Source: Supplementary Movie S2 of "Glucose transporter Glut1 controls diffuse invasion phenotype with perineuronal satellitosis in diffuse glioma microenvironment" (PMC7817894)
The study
The authors put a histone H3.3 K27M mutant plasmid into OS3 cells, a mouse glial line immortalised with SV40, to make a line called IG27. OS3 cells with an empty vector are the control ("WT"). They study how such cells behave in mouse brain and in culture, including their contacts with neurons and blood vessels.

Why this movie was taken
It is the IG27 half of an in vitro co-culture test; a companion movie shows WT cells. Primary neurons from newborn mouse brains were first cultured until they formed aggregates, then IG27 cells were added. Single greyscale panel of live cells, apparently phase contrast, with no fluorescent marker; the label reads "IG27 cells + neurons". Individual cells are not labelled by type. The printed clock runs from about -8 h 40 min to 39 h (the paper describes 48 h time lapse); what time zero marks is not stated. The frame interval and the scale bar length are not given for this movie.

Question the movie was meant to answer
How do IG27 cells move and behave over time in a culture that contains neurons and neuronal aggregates?

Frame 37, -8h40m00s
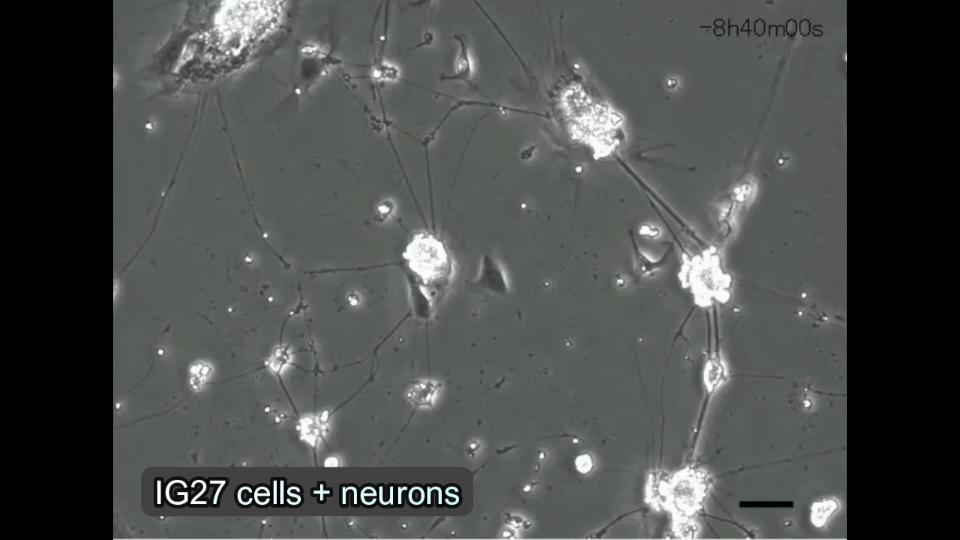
The neurons from newborn brain have already sorted into compact clusters and wired them together. Neurons in culture usually clump when they stick to each other better than to the dish, and their neurites then bundle along shared paths. Here the piled-up cell bodies are thick enough to shine in phase contrast, and the straight double cables between the right-hand aggregates suggest bundled neurites under tension. Thinner, branching neurites link the smaller clusters, leaving wide areas of nearly bare substrate.

Into this network the experiment introduces IG27 glial cells. Histone H3.3 K27M is known to inhibit PRC2 and lower H3K27 trimethylation broadly (PMC9912509), which derepresses many genes. The test is whether these cells wander at random, follow neurites as tracks, or gather and stay at neuronal aggregates.

For now, non-neuronal-looking cells are sparse. A flat, angular cell lies just beside the central aggregate, another dark cell body abuts its lower edge, a forked cell sits near the right-hand aggregate, and others lie near the large upper-left and upper aggregates. The authors' companion tracking movie follows these three cells and two of the upper ones as IG27, so added cells are already present. No marker here confirms it, and other flat cells could be glia carried over from the primary culture. Small bright round bodies may be dead or unattached cells. One frame cannot show movement, so proximity is not yet attraction.

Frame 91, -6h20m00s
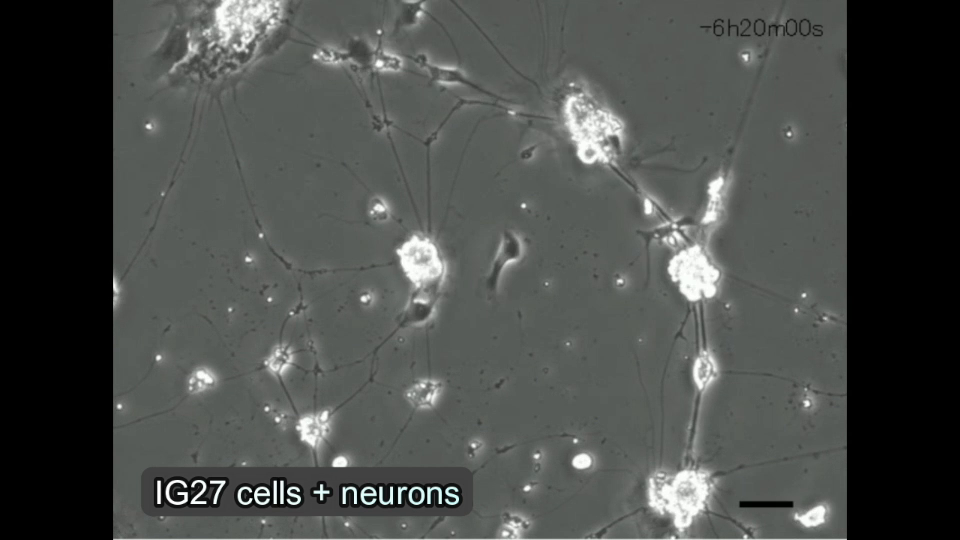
Motile glial-like cells are engaging the neuronal network, and contact seems to change how they behave. The forked cell by the right-hand aggregate reached its edge within about 40 minutes, then stayed, spreading arms across the base of the cable instead of crawling on. Near the top, another cell moved onto a neurite path and stretched along it, as expected if adhesion to neurites guides its protrusions. The dark cell under the central aggregate kept its contact.

The solitary cell on bare substrate is a useful contrast: it changed from angular to crescent to a broad front with a trailing tail, typical of actin-driven crawling, yet drifted slightly away from the nearby central aggregate. So attraction at a distance is not evident; chance encounter followed by adhesion would suffice.

The network is also mechanically active: the two strands above the right-hand aggregate drew together, and that aggregate shifted slightly, probably through neurite zippering and tension, perhaps with pulling by the attached cell. The authors' companion tracking movie counts the forked, neurite-riding, solitary and dark cells as IG27, although nothing in this panel marks them.

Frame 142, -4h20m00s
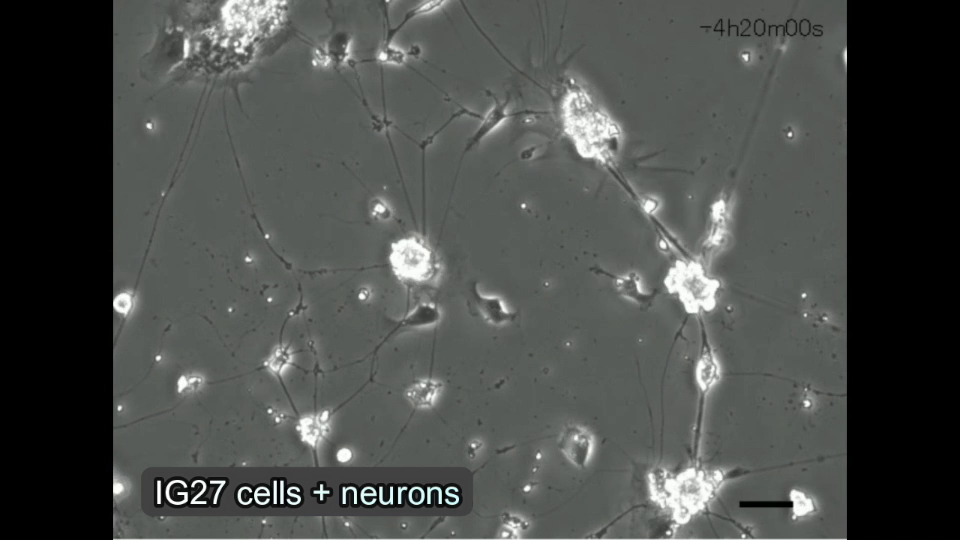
Contact with neurons is proving reversible. The forked cell that I said had stayed at the right-hand aggregate held on only for about another hour, then drew in its arms, slid off the cable base and now spreads on bare substrate nearby, a process pointing away. Its adhesions to the neurites were evidently weak enough to turn over.

The neurite-riding cell held its track: it travelled along the bundle toward the upper aggregate, then stopped at a branch point and sent an arm down the neurite leading to the central aggregate. That fits contact guidance, with junctions as sites for reorienting.

The solitary cell stretched out, pushed a broad lamella away from its long tail, then retracted the tail, probably by actomyosin contraction. It passed the central aggregate without turning to it.

One bright round body near the bottom flattened into a spread cell, so it was alive and newly attaching, perhaps IG27. Below the right-hand aggregate, the paired cables zippered together.

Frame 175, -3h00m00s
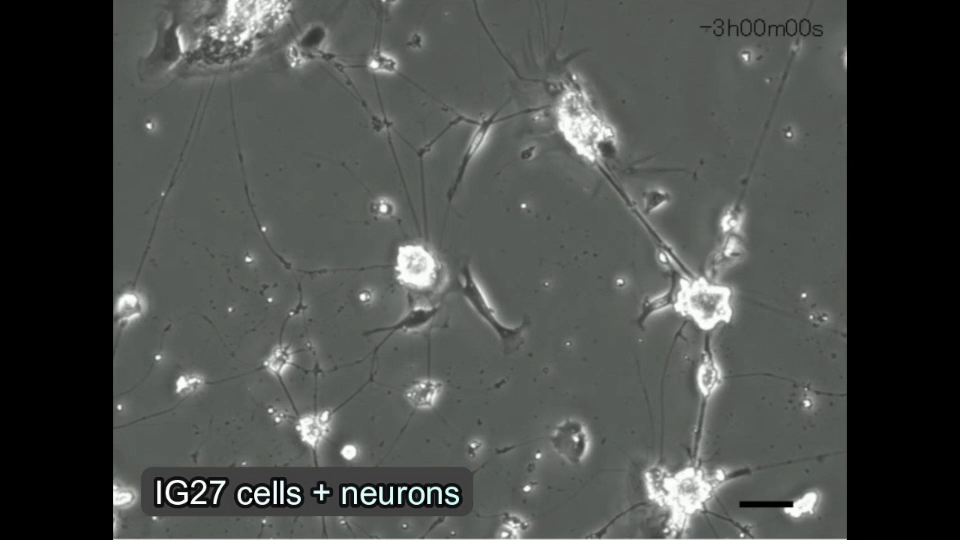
Motile cells are cycling between release and re-engagement with neurons. The forked cell, which I described as leaving, planted a foot on the right-hand aggregate by about -3h40, withdrew its long opposite arm and pulled its body against the cluster, reaching back to the cable base. Renewed adhesion followed by actomyosin contraction would explain that order. Because it had stayed within arm's reach, the return needs no long-range attractant.

The neurite-riding cell took the branch it was probing: its body left the junction and became a narrow spindle along the strand toward the central aggregate. The solitary cell stretched into a spindle instead of moving on, one end beside that aggregate and a lamella at the other, so my "passed without turning" was premature.

A bright round body on the upper cable slipped off and spread beside it, another living cell gaining adhesion.

The right-hand aggregate shifted away from both the upper aggregate and the returning cell, lengthening the upper cable, so tension from the lower cable is likelier than pulling by that cell.

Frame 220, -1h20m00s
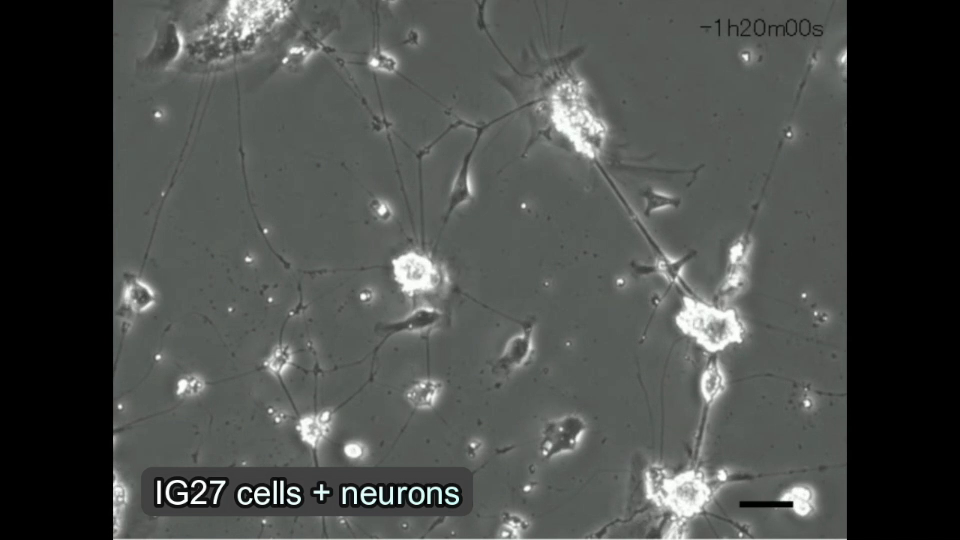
Neurite cables are now serving as a substrate in their own right. The forked cell let go of the right-hand aggregate: it stretched a foot away, then from about -2h20 drew its body up to the cable, and by -1h40 straddled it with a lamella on each side, leaving a thin strand behind. Its adhesion evidently shifted from the cluster to the bundle, so re-engagement with the aggregate was again temporary.

The solitary cell's contact was not holding it either: its body snapped to its far end between about -2h20 and -2h00, then moved on little. A fine strand still reaches toward the central aggregate, probably a slow-releasing tail, though it could be a neurite drawn out with the cell.

By contrast, the neurite-riding cell slid nearer the central aggregate, and a small branched cell approached the upper one, while the dark cell below the central aggregate stayed.

The right-hand aggregate moved further from the upper aggregate as the lower cable shortened, strengthening the case for lower-cable tension.

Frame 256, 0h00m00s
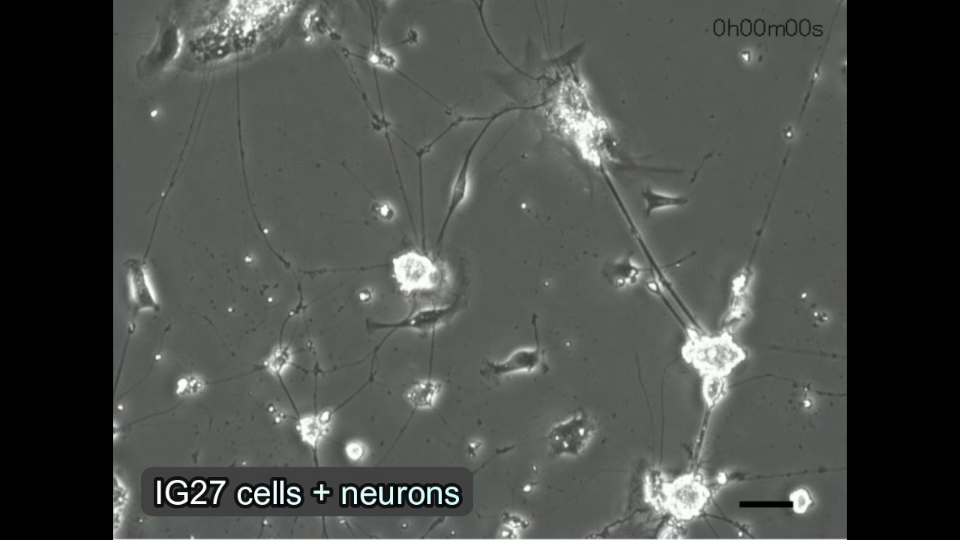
A cable can be an obstacle to cross as well as a track. The forked cell kept its grip on the bundle until about -0h40, then shifted its body over to the side facing the central aggregate. By 0h it lies on bare substrate, trailing a thin process back across the cable, so my reading of the cable as a settled home was premature.

The solitary cell's last strand toward the central aggregate disappeared between -0h40 and -0h20, consistent with adhesion failing under tension. The cell then repolarised, extending a new process away from its remaining tail. The dark cell beneath that aggregate briefly became bright and compact, then stretched along its edge without leaving. The neurite rider stalled as a thinner spindle while its junction slid toward the upper aggregate, probably by zippering.

The lower cable kept shortening as the upper one lengthened and its strands separated. No influx of cells marks time zero.

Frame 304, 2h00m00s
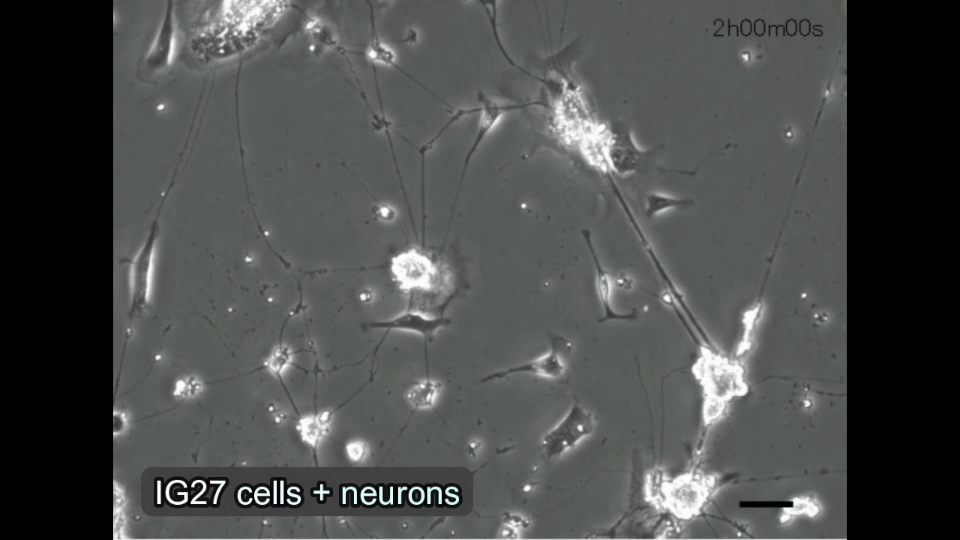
Motile cells are resetting their polarity, and touching a neurite does not fix their direction. The neurite rider reversed: from about 0h40 it slid back up the strand, and by 2h its body sits on the cable near the upper aggregate, leaving only a thin line toward the central one. Neurites therefore guide it in either direction, which weakens any idea that it was homing to the central aggregate. At the far left, a blocky cell stretched into a long spindle along its neurite, another sign of contact guidance.

The forked cell pulled its last process off the cable by about 1h20, leaving small bright beads (probably debris), then lengthened on bare substrate across its former axis. The solitary cell drew its body away from the central aggregate, trailing a thin tail.

A granular cell emerged on the upper aggregate's flank from about 1h, perhaps from underneath, and stayed in contact. The dark cell still spans the central aggregate's lower side. The right aggregate kept moving along the shortening lower cable.

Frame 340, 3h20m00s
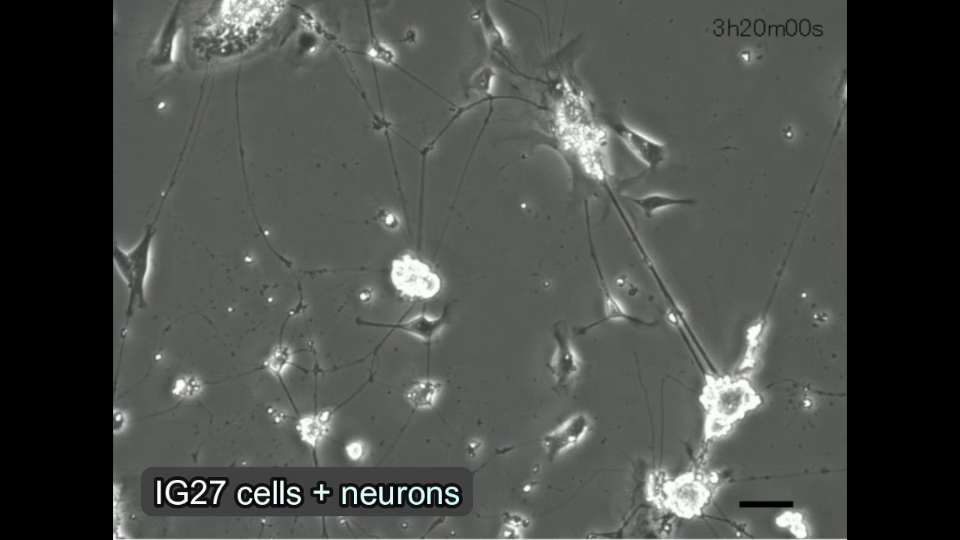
A flat cell on the central aggregate has rounded up without leaving it, possibly to enter mitosis. The thin, spread cell skirted the cluster through 3h, when a single dark centre showed in it, and by 3h20 it had drawn in, leaving a brighter, lobed cluster. Contraction after loss of adhesion could also be this fast, and no division is visible yet. The dark cell beneath shifted its body but stayed close. The granular cell on the upper aggregate's flank stretched into a spindle and has largely peeled away.

The neurite rider stepped off its cable, yet the line toward the central aggregate persists, so it is probably a neurite, not the cell's own process as I implied. Another cell now travels the strand entering from above.

On bare substrate, the solitary cell withdrew its tail by 2h20 and repolarised almost at right angles. The forked cell moved its body into a two-armed front while its opposite process lengthened toward the upper aggregate, so protrusion and body movement are uncoupled. The right aggregate continues down its shortening cable.

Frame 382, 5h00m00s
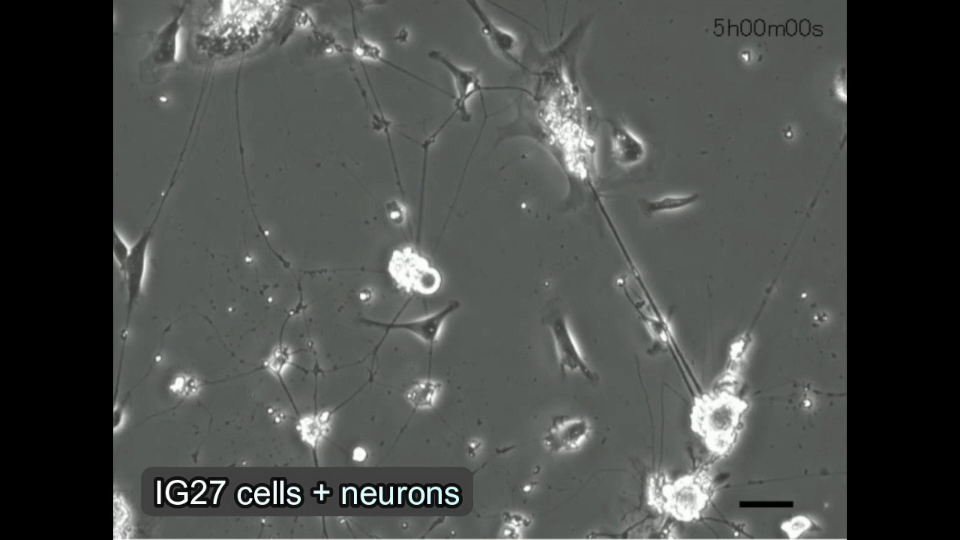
The motile cells keep returning to neurites, but through short-range adhesion and contraction. The forked cell, last crawling free, touched a neighbouring cell with one arm at about 3h40 to 4h while its opposite front reached toward the cable. It then released the neighbour, shortened its long upper process and pulled its body onto the bundle by 4h40, where it remains at 5h. Release from the neighbour could reflect contact inhibition of locomotion, but with the opposite front already advancing, simple tension would also do.

The neurite rider re-engaged the network, spreading arms across the junction near the upper aggregate, so its step off was temporary. The granular cell on that aggregate's flank compacted instead of leaving.

At the central aggregate, a smooth, bright-rimmed round cell has stood out since 3h40. Prolonged rounding strengthens mitosis as a possibility, though no division is visible and loss of spreading could look alike. The dark cell beneath still stays close.

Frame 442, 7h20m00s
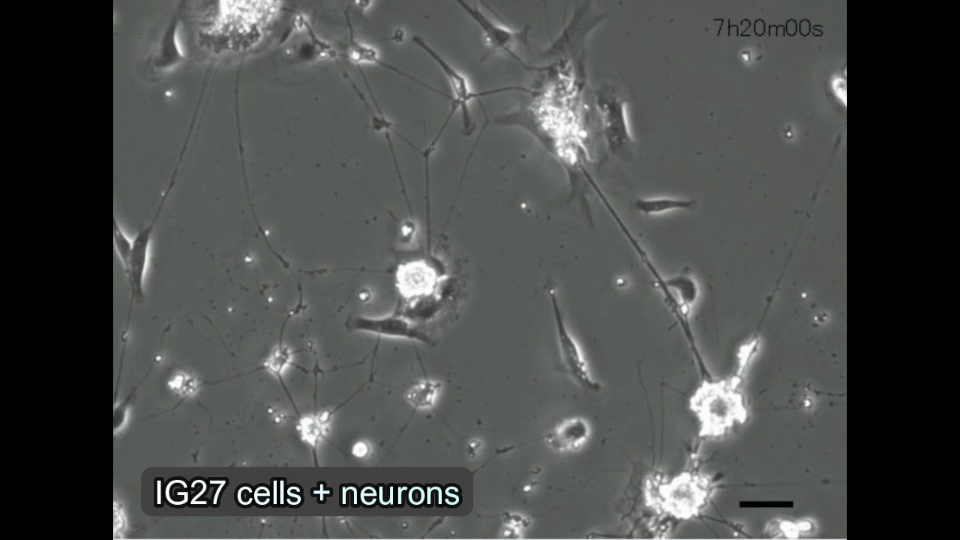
The rounded cell on the central aggregate has most likely divided in place. It stayed round until about 5h, looked oblong at 5h20, and by 5h40 had respread as two dark bodies with a bright cleft between them, where only one dark centre was seen before rounding. About two hours rounded, then two bodies, fits mitosis; the cleavage itself falls between frames, so a hidden second cell is not excluded. Both stay pressed to the cluster, so growth there need not come from migration alone. The dark cell beneath withdrew its raised arm and shifted along the cluster's lower side, still touching the newly spread material.

The forked cell crossed its cable again. It straddled the bundle with an arm on each side, moved its body to the central-aggregate side by 6h, then transferred it to the opposite side by 7h. Competing protrusions, resolved by contraction, probably decide which side wins. The granular cell respread and pressed back against the upper aggregate's flank.

The right aggregate has reversed, edging toward the upper aggregate as its lower link lengthens and the upper strands zipper together; tension balance, not steady pull from below, now fits better.

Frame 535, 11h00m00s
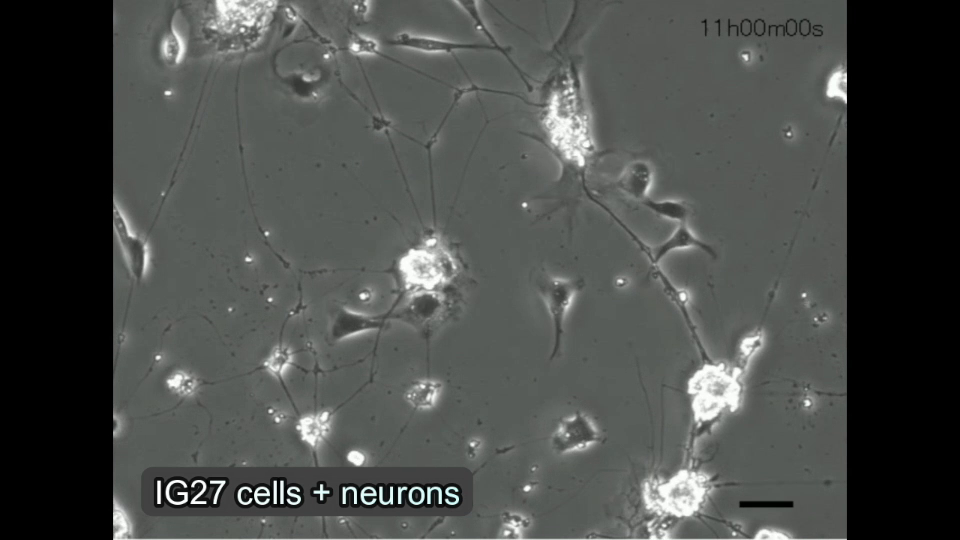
A glial cell leaving the large upper-left aggregate is opening a hole in its own spread. Tracked as IG27 by the authors, it lost its place at the aggregate's edge, and from about 8h40 a small clear patch beside its body widened, until by 11h a thin dark rim encloses bare-looking substrate. It may be an opening in a thin lamella, as transcellular tunnels form in endothelial cells (PMC5490010), or two arms that met.

The neuronal network holds other motile cells by tethers while they change partners. The forked cell, curled against the cable at 7h20, released all but one foot and by 11h stands off it as a tripod, with a new arm pointing away. The bundle kinks toward that foot, so the cell is probably pulling on it. A spindle cell reached across the same cable at 9h, then recoiled within 40 minutes and closed up against the forked cell. The granular cell slid off the upper aggregate's flank to join them, so contact between these cells does not simply repel.

The dark cell beneath the central aggregate is now crawling outward behind a fan-shaped front, trailing a tail, while a small bright body merged into that aggregate. The solitary cell reversed polarity. The neurite rider left its junction and stretched between neighbouring strands.

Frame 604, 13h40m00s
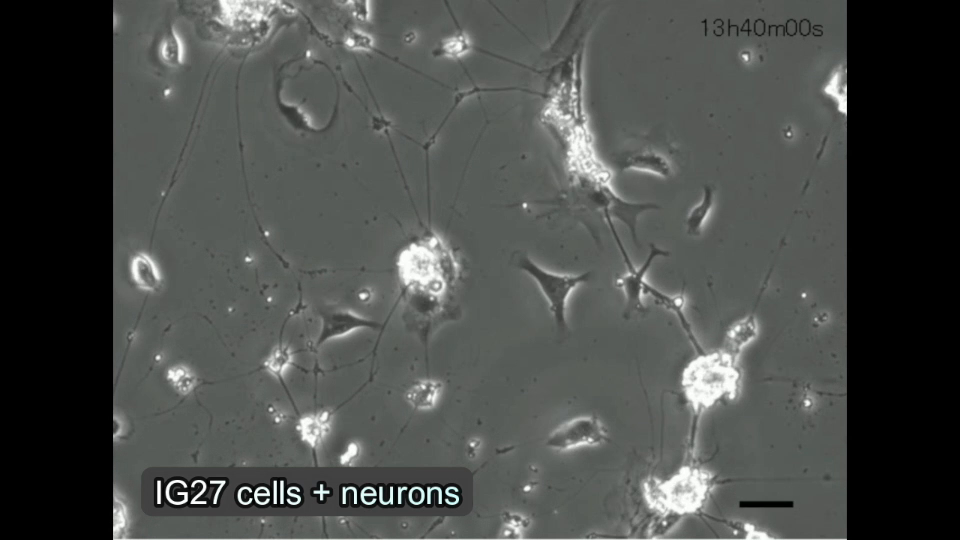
Glial-like cells are breaking contacts with each other while tension moves them across the network. The forked cell crossed its cable again: a small lamella gripped the far side by 11h20, the body squeezed over by 12h40, and the long arm left behind then shortened. Anchor first, contract later fits this order, and the bundle now kinks toward the new side.

Its companions dispersed. The spindle cell released it by 11h20, backed off and turned upright, while the granular cell drew away from the upper aggregate, so the three-cell chain was temporary. At that aggregate's base, fine lamellae that had already fanned out now prove to belong to a flat cell, whose dark body came into view by about 12h20.

The dark cell beneath the central aggregate pulled free by 13h40, its tail now pointing back toward a neurite, though flat cells remain against the cluster. Even long contact is therefore reversible. The ring-shaped cell below the upper-left aggregate kept its thin rim closed while the clear area inside grew.

Between 13h and 13h40, the far-left spindle rounded up and the neurite rider became compact and bright; lost adhesion or mitotic entry could explain either, and no division is visible.

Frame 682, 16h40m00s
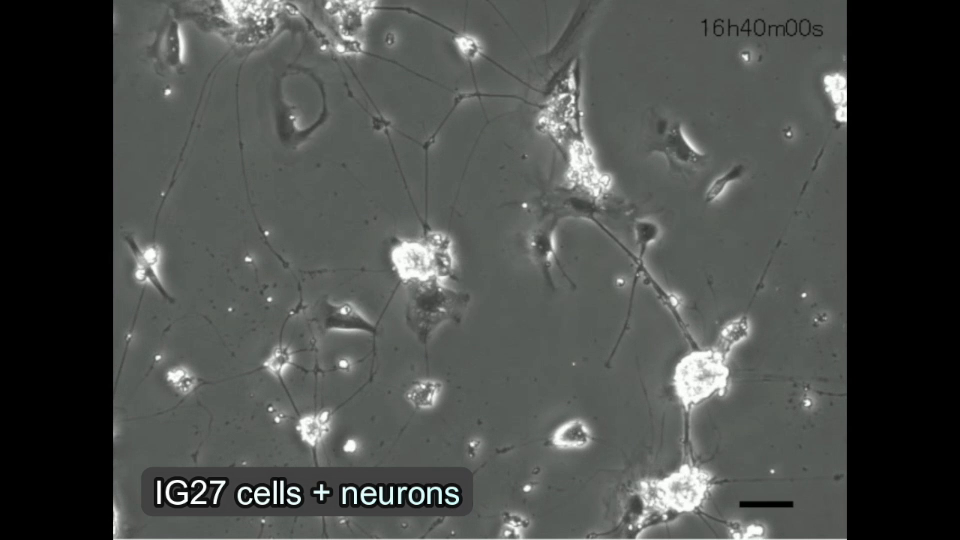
The forked cell shows that its longest protrusion does not decide where it goes. From 13h40 to about 15h it extended a process toward the bare substrate on the central-aggregate side, yet its body then slid the other way. It thickened the opposite arm by 16h and sits beyond the cable at 16h40, trailing the long process. The bundle's kink straightened, which supports the idea that this cell had been pulling on it. Anchoring before contraction is still plausible, but the stronger anchor evidently wins, not the longer arm.

The solitary cell, three-armed until now, narrowed into a spindle and, mostly after 15h40, drew its body up to the flat cell under the upper aggregate, leaving tails behind, while the granular cell crawled farther away. Traffic around that cluster therefore runs both ways.

The ring-shaped cell's clear interior grew wider than the central aggregate by about 16h, then its far rim recoiled toward the cell body by 16h40, as expected of a thin strand under contractile tension.

The far-left rounded cell respread as one spindle carrying bright bodies, with no clear division. Beneath the central aggregate, the flat material spread wider.

